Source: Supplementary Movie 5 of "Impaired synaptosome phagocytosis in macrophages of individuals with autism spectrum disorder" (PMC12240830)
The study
The authors take blood monocytes from adults with autism spectrum disorder (ASD) and typically developed (TD) adults, differentiate them for 6 days into macrophages with either GM-CSF (classically "M1") or M-CSF ("M2"), and test how they handle synaptosomes purified from neurons derived from healthy-control human iPS cells.

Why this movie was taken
It is one of a set of eight comparing the two macrophage types from one TD and one ASD donor. This one shows GM-CSF macrophages from donor ASD21 in a glass-bottom dish, filmed from immediately after synaptosomes were added. The synaptosomes carry pHrodo Red, a dye that brightens in acidic compartments, but this is the phase-contrast channel (label "Ph"), so the dye is not visible; the Texas Red channel is a separate movie. Single panel, 20x objective, one image every 9 min for 90 min (11 frames). Scale bar 10 µm, bottom left.

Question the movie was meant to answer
What do these macrophages look like and do, in shape, position and contact with surrounding material, during the 90 min after synaptosomes are added?

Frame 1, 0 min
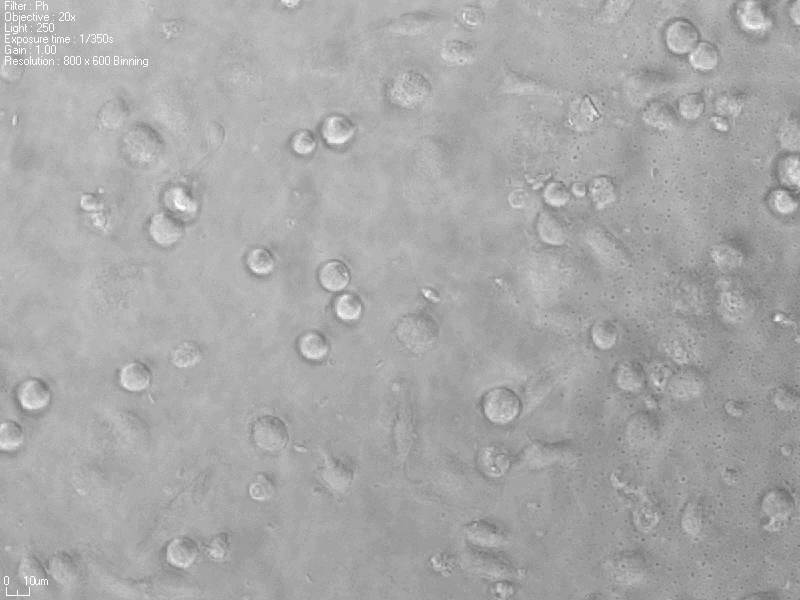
These are human blood monocytes from an autistic donor that GM-CSF has driven for six days toward macrophages, cells that survey their surroundings with ruffles and protrusions and engulf what their receptors bind. The experiment offers them synaptosomes, pinched-off nerve terminals that typically measure about a micrometre or less. Uptake would normally require surface contact, receptor binding, an actin-driven cup closing around the particle, and then acidification of the phagosome. pHrodo reports that last step but is invisible here, so phase contrast can show shape, movement and contact, not internalisation.

At time zero the population is mixed. Many cells are compact, refractile spheres roughly 10–14 µm across, probably loosely attached or not spread. Others are broader, granular and low in contrast, consistent with flattening onto the glass, and a few are spindle-shaped with tapered ends, suggesting polarised adhesion. Some cells sit in pairs or small groups, and irregular bright clumps beside several of them may be cell debris or aggregated material.

Fine dark specks lie among the cells across one side of the field and are sparse on the other. They could be unevenly delivered synaptosomes, but at this resolution other particles, or dirt in the optical path, remain possible. Whether cells move toward the specks or clear them is what later frames can test.

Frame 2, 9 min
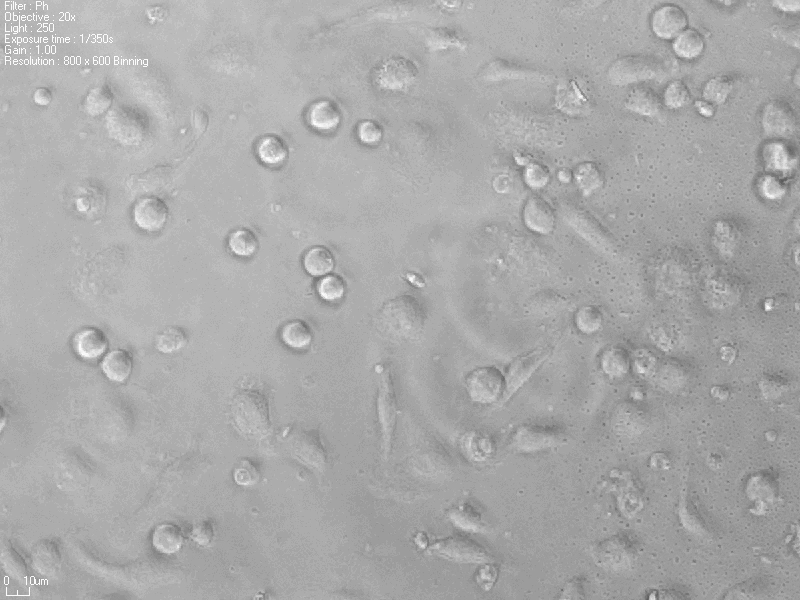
Some macrophages are spreading on the glass while others remain unanchored. The field as a whole has shifted by about 9 µm, so only movement relative to neighbours counts. A cell lower down on the speck-poor side that was round at time zero is now broader, granular and ragged at its upper edge, and a cell on the speck-rich side has gained a tapered end. The large sphere beside the diagonal spindle cell near the centre is still round and about 16 µm across, but its rim is less refractile, which may be the start of flattening. Spindle cells stand out more, partly because focus has settled, but nearby spheres stay crisp, so focus alone does not explain these changes. Integrin adhesion and actin-driven protrusion probably underlie them. It could be recovery from handling rather than a response to synaptosomes.

Some bright spheres have changed neighbours: the upper cell of one pair has gone, and another sphere now sits beside a different one. Rolling or drifting in the medium fits better than crawling over such distances.

The specks shifted together with the cells, so they lie in the dish and not in the optical path. They show no obvious clearance around cells, so uptake cannot be judged.

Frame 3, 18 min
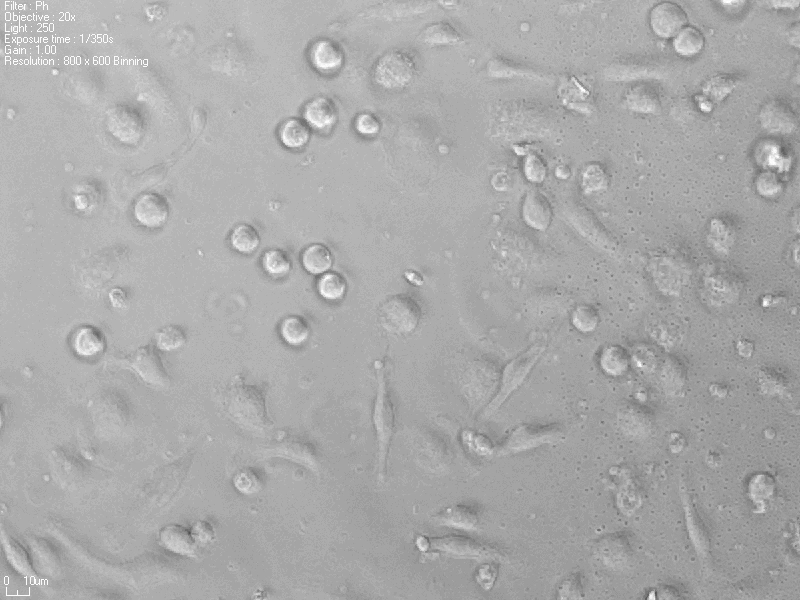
Adherent macrophages are still spreading, and several are now polarising. The large sphere beside the diagonal spindle cell near the centre has lost its refractile rim and now lies broad, granular and faint, while a neighbouring sphere is unchanged. The diagonal spindle itself, another near the lower edge of the speck-rich side and one at the lower left corner look longer or more sharply tapered. A rounded cell lower on the speck-poor side has become oval, and one near the speck boundary has drawn out a point toward its neighbour. Protrusion at the cell ends, balanced by actomyosin contraction, probably drives this. Because it happens on both sides of the speck boundary, it need not be a response to synaptosomes.

The spheres remain mobile: one has shifted roughly 10 µm to touch a neighbour, and two appear in previously empty spots, while the lower sphere of a left-hand pair has gone. A tapered cell now lies close by, so that sphere may have spread or floated away. The contacts look passive. Specks persist around the cells, so clearance is still not evident.

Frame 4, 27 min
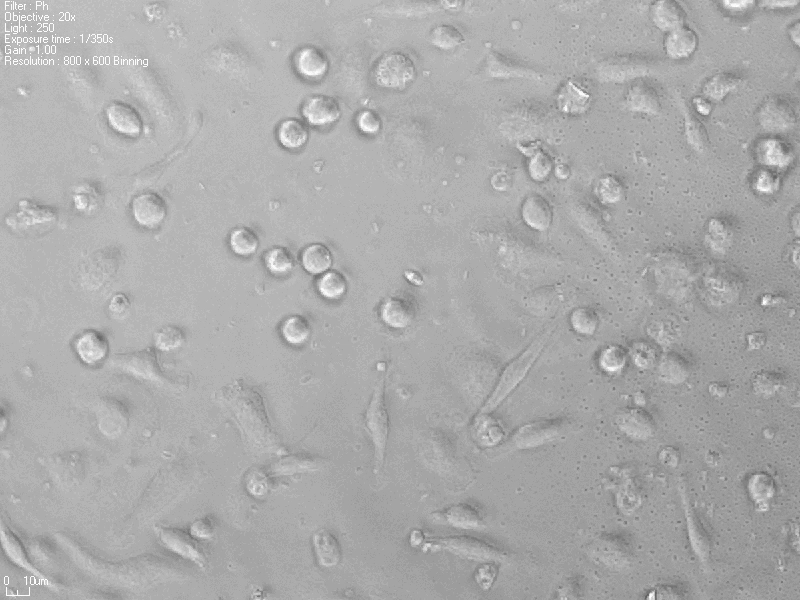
Attachment now looks dynamic and reversible rather than a steady march toward flattening. Two cells that were broad, granular and faint at 18 min, one at the upper left and one above the vertical central spindle, are now compact with sharp refractile edges, the first lemon-shaped. Actomyosin contraction with loss of adhesion probably pulled them in, though a change in a cell's height could also sharpen it. Neighbouring spheres barely changed, so a field-wide focus shift is unlikely. This warns against using low contrast alone as evidence of lasting spreading.

Other macrophages continue to polarise: the diagonal spindle cell has lengthened, an oval cell at the lower left has become pointed, and a broad cell nearby has extended toward its neighbour. The granular body at the diagonal spindle's lower end, round at 9 min and drawn into a bright pair at 18 min, is round again, so it is probably one deformable cell or cell remnant. The spindle's end now touches it; this shows contact, not engulfment.

The central chain of spheres has hardly moved, so drifting has slowed there. Specks persist without visible clearance.

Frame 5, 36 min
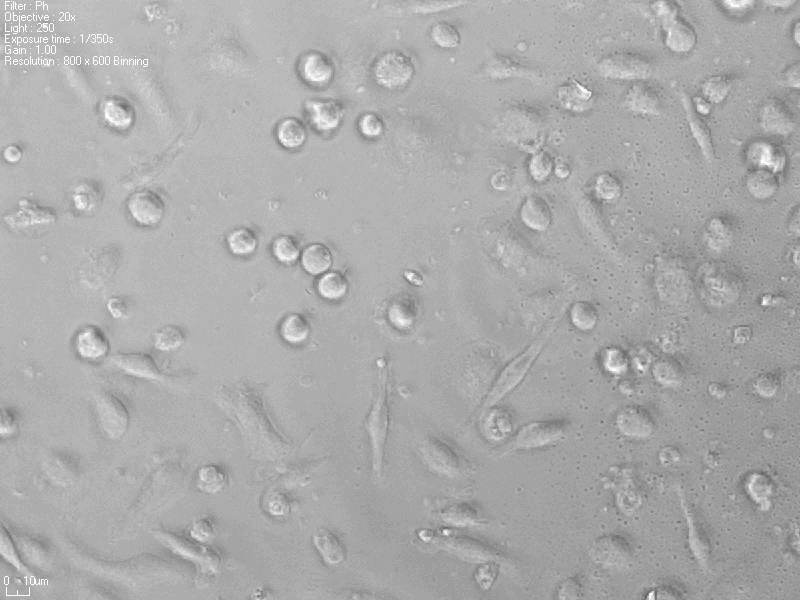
The macrophages are still remodelling in both directions, some elongating while others retract. On the speck-rich side, a short, faint cell toward the top is now a longer, sharply outlined spindle, consistent with protrusion at its ends. Nearby, a broad, diffuse granular cell has drawn in to a compact oval with a clearer border, separating it from its neighbour; actomyosin contraction is a likely cause, though a change in cell height could contribute. The upper-left lemon-shaped cell has rounded further, so its retraction continued for a second interval and was not flicker.

Loosely attached cells still shift: one sphere in the central chain moved about 5 µm to touch its neighbour, and a granular round body appeared at the lower left, probably drifted in or rounded up.

The granular body remains against the diagonal spindle's lower end but keeps its own outline, so that contact has lasted without visible engulfment. Specks persist close to cell edges with no cleared zones, giving no sign of bulk uptake, although individual synaptosomes could be taken up unseen.

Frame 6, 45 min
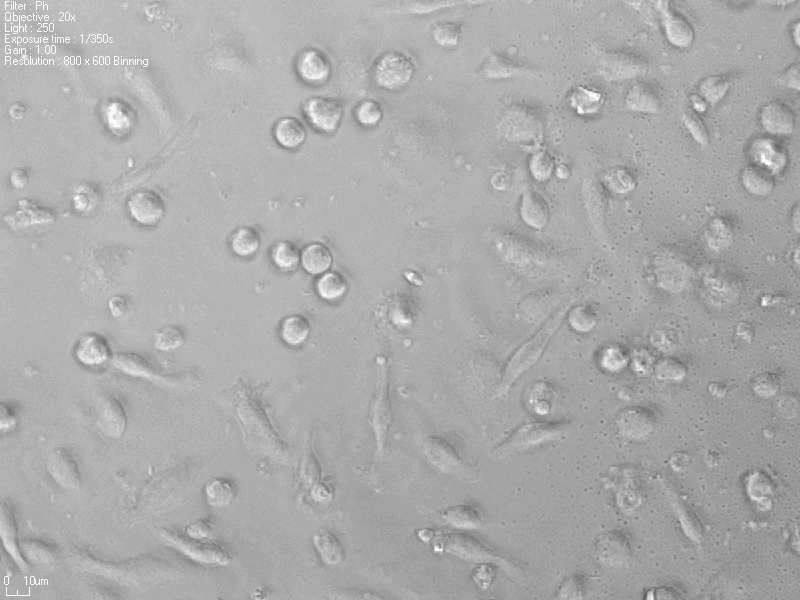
Protrusions now prove short-lived: the speck-rich spindle that lengthened by 36 min has shortened by roughly half, probably as adhesions released and actomyosin contracted. The diagonal spindle has begun to shift along its own axis: its lower end has withdrawn by about 11 µm while its body slides up toward a round cell, a first hint of crawling. A rounded cell above it has become teardrop-shaped, pointing toward its neighbour. The broad cell left of the central spindle keeps the ragged, spiky upper edge it has carried since it spread, suggesting continuing ruffles or filopodia. The refractile sphere above the central spindle has gained a granular fringe around a bright core, consistent with early spreading, though blebbing would look similar.

The granular body no longer touches the diagonal spindle, and a similar one lies about 20 µm away. If it is the same body, both it and the spindle's end have moved, so the contact ended without engulfment; drift is more likely than crawling for the body. Another round body now touches a sharply tapered cell at the lower left.

Specks still surround cells on the same side, so neither attraction nor bulk clearance is apparent halfway through.

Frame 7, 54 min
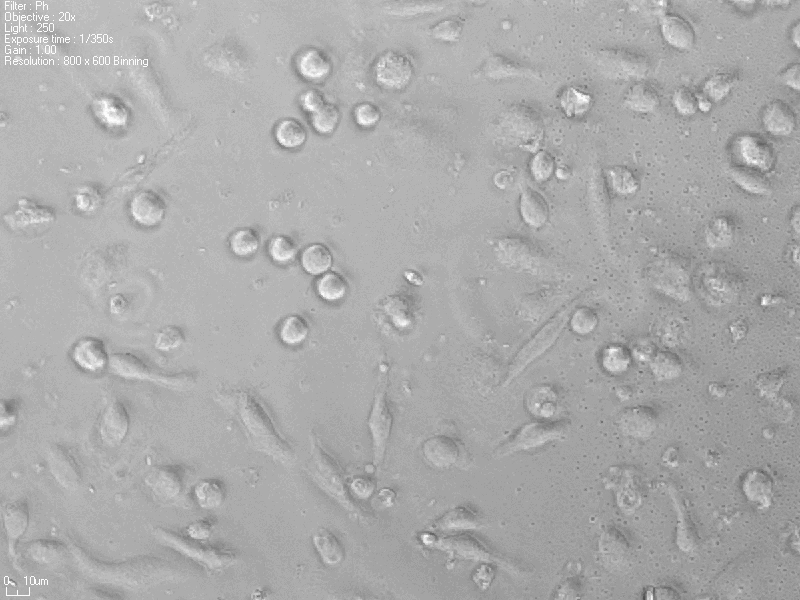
Macrophages keep switching between elongated and compact shapes, and single cells can now be seen reversing. On the speck-rich side, a slanted elongated cell has become compact and shifted about 12 µm to sit beside a small bright body, while farther right a rounded cell has become a narrow spindle against its refractile neighbour. An oval cell right of the central spindle has rounded, probably by actomyosin contraction, and a spindle lower on the speck-rich side is now club-shaped, its bulk at one end and a thin tail whose tip meets a short row of granules. The teardrop cell near the speck boundary has put out a thin process toward a small round body. The broad cell left of the central spindle has a smoother outline than at 45 min, though some tufts remain at its upper end.

The short tapered cell near the central spindle's foot has lengthened markedly. Two granular bodies lie beside it, so contact here persists or re-forms, without visible engulfment. The cell above that spindle has broadened, favouring spreading.

One bright sphere in the upper cluster now appears as two; separation of overlapping bodies is likelier than division in differentiated macrophages. Specks remain uncleared.

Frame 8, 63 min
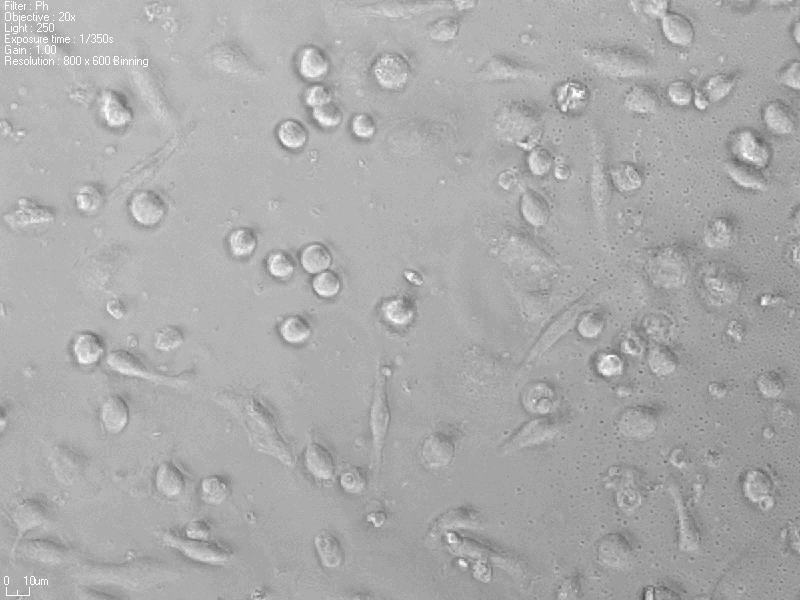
Macrophages retract and extend side by side in this interval. The tapered cell near the central spindle's foot has shortened into an oval, losing the length it had gained by 54 min, and a diffuse cell at the lower left has become a sharp-edged oval, probably as adhesions release and actomyosin contracts. The diagonal spindle has withdrawn its lower end by a further 8 µm or so while keeping a faint upper extension; its rear has now moved the same way for several intervals, so crawling is more likely than simple shortening. In contrast, the vertical spindle on the speck-rich side has lengthened upward by about 10 µm.

The teardrop cell's thin process now bridges to the small round body. That body lay still until 45 min and has since moved about 3 µm toward the cell, so the process is probably attached and pulling.

The cell above the central spindle has lost its granular fringe and is again a compact, bright sphere; its fringe was a transient extension or blebbing.

At the bottom, an elongated cell has drawn in a thin end, and the bright body it held there now sits about 11 µm farther in, against the cell, with other fragments beside it. This is close contact, but engulfment cannot be seen. Specks remain beside cells, uncleared.

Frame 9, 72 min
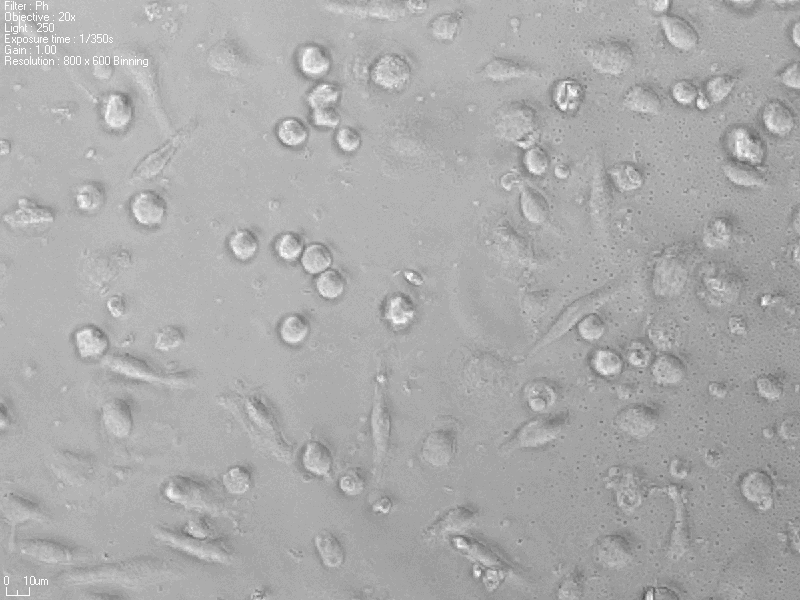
Extension and withdrawal continue together. At the lower left, an oval macrophage has become an elongated body with a bright, thick end and a thin granular apron, probably an actin-driven lamella, though overlap with a flat cell is possible. The nearby club-shaped cell has spread its bulk along its length, and its blunt end again abuts the adjacent round cell. The diagonal spindle has lengthened its upper extension by roughly 10 µm while its lower end drew up by about 6 µm more. The club-shaped cell on the speck-rich side has a forked tip where its thin tail meets a strand of granular material, so part of the fork is probably that material rather than the cell. Meanwhile, the vertical spindle on that side and the diagonal cell at the upper left have shortened.

The small round body held by the teardrop cell's process remains attached.

One sphere in the central chain has shifted about 8 µm to make a touching row of three, probably passively. A granular body has moved about 10 µm beside the newly elongated cell. Specks remain near cells, with neither engulfment nor clearance evident.

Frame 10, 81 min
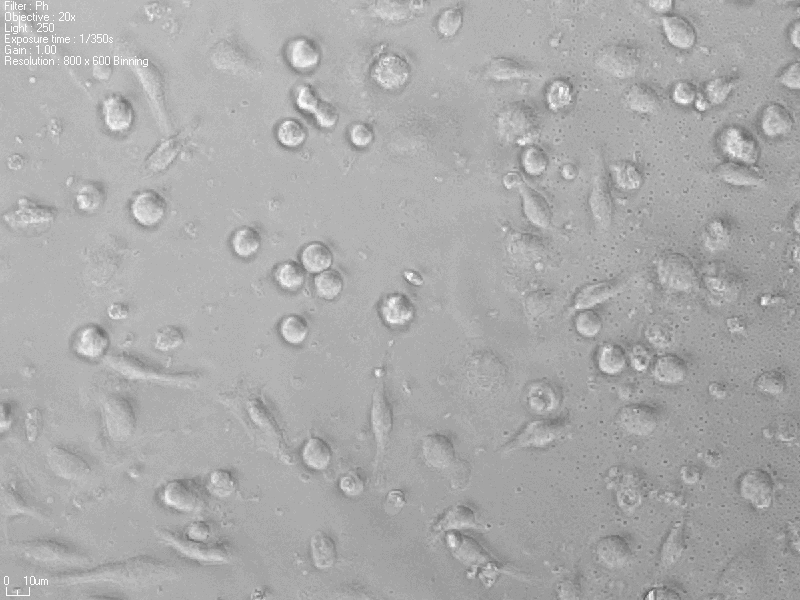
The diagonal spindle macrophage has pulled in its rear: its lower tail has withdrawn by roughly 28 µm, its body is shorter and thicker, and a thin upper extension remains. Because that upper extension had lengthened by 72 min, this is rear retraction during crawling rather than simple shortening, probably by adhesion release and actomyosin contraction. In human monocytes, blocking the Rho kinase ROCK leaves elongated trailing ends (PMC4848558), which makes Rho-driven contraction a plausible cause here.

Other protrusions are equally short-lived. The lower-left cell has lost its granular apron and rounded up, with a granular body now against it. The club-shaped cell on the speck-rich side has pulled back from the granular strand, which stays behind. The oval cell right of the central spindle has put out a smooth, faint lobe, a lamella or bleb. Above the diagonal spindle, the teardrop cell has narrowed behind a thicker neck that still joins it to the small round body, but that body keeps its outline.

The row of three spheres has become a triangle, probably passively. The upper pair is now dumbbell-shaped, so one constricted cell is possible as well as two touching. Specks persist without visible clearance.

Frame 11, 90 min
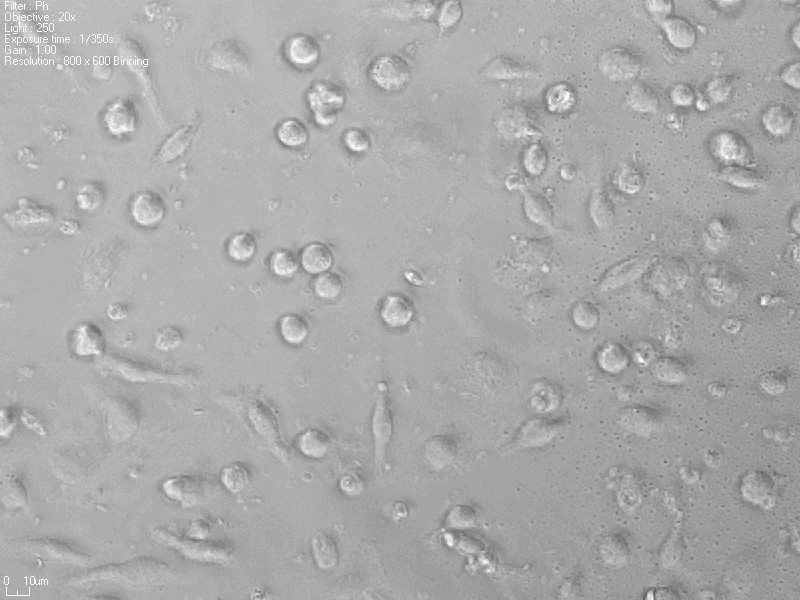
The diagonal spindle macrophage has now followed its upper extension: its body lies roughly 14 µm farther along that line, free of the round cell it touched and abutting a broad granular neighbour, while nearby cells barely shifted. This supports the 81-min reading of crawling, in which the front extends first, then the rear detaches and actomyosin contraction probably brings the body forward.

Elsewhere, protrusions were withdrawn. The vertical spindle on the speck-rich side lost most of its upper process, and the lobe on the oval cell right of the central spindle vanished. The central spindle's upper tip shortened by about 6 µm with a small bright bead still at its end, either an attached particle drawn inward or a swelling of the process itself.

The small round body on the teardrop cell's neck now lies about 6 µm from where it rested at 45 min, still outside and with its outline intact. At the bottom, the granular body lodged against the elongated cell has lost its compact form and lies as bright fragments along it, perhaps being broken up.

The upper dumbbell became an irregular granular cluster, leaving its identity unresolved. Nearly all specks keep their exact places at 90 min: some macrophages are motile and pull on material they touch, but phase contrast neither shows nor excludes synaptosome uptake.

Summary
GM-CSF macrophages combine integrin adhesion, actin-driven protrusion and actomyosin contraction to change shape and crawl; those molecules are inferred here, not imaged. At 0 min the field held refractile spheres, broad granular cells and a few faint spindles. From 9 to 27 min tapered, attached cells became more evident, though settling focus contributed. A large sphere flattened completely by 18 min, yet other cells were already retracting by 27 min. Extension and withdrawal then ran side by side, as at 63 min, when some cells shortened while a vertical spindle lengthened.

The clearest directed behaviour came from the diagonal spindle. Its rear began to withdraw at 45 min and pulled in by about 28 µm between 72 and 81 min; by 90 min it was a shorter cell beside a granular neighbour. Meanwhile the central chain of spheres stayed round, with small, probably passive shifts. Most contacts with granular bodies formed and broke, but a teardrop cell bridged to a small body by 63 min and held it to 90 min, and an elongated cell at the bottom drew a bright body inward.

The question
The movie answers partly. Shape and position are clear: this is a mixed population of rounded, oval and spindle cells, with reversible protrusions (27, 45 and 72 min) and at least one crawling cell (45 to 90 min).

Contact is partly answered. The diagonal spindle touched a granular body at 27–36 min and lost it by 45 min. Two other cells kept hold of material from 63 min or earlier. The identity of that material is unknown.

Synaptosome handling is not answered by phase contrast. The dark specks moved with the dish at 9 min and then kept their places; about 95% of those present at 9 min were still there at 90 min. They are therefore not dirt in the optics, but marks or particles fixed in the dish, and no evidence of uptake. In the companion Texas Red movie of the same field (Supplementary Movie 6), the specks give no detectable signal, while puncta brighten within the flattened cell from 27 min and the bottom elongated cell from 54 min. That suggests acidified cargo, though without a no-synaptosome control no behaviour can be attributed to the synaptosomes, and one donor cannot show an ASD effect.

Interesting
1. The diagonal spindle's body moved roughly 45 µm between 45 and 90 min, about 1 µm/min, passing a nearly stationary round cell. That matches the approximately 1 µm/min reported for mouse macrophages on flat surfaces (PMC4848558). I am confident that it migrated, but not that it was attracted to the granular cell it reached. Track many cells with and without synaptosomes, and label dying cells with annexin V.

2. Material in contact moved toward cells: the teardrop cell's small body by about 6 µm (45–90 min), the bottom cell's bright body by about 11 µm (54–63 min), and the bead on the central spindle's process by about 11 µm (45–90 min, with reversals). Traction through an attached process, retrograde actin flow or simple shortening could each do this, and the bead may be a swelling. Confidence in the movements is good; in their cause, low. Image faster with membrane and pH-independent synaptosome labels, with and without actin inhibition.

3. Several spheres stayed round for 90 min while neighbours remodelled. In the companion Texas Red movie the brightest puncta lie in flattened or elongated cells, while the central spheres show only a weaker signal. Spread cells may engulf more, or the spheres may be poorly adherent, less differentiated or dying. The contrast rests on a few cells. Score uptake by shape with viability dye and macrophage-marker staining.

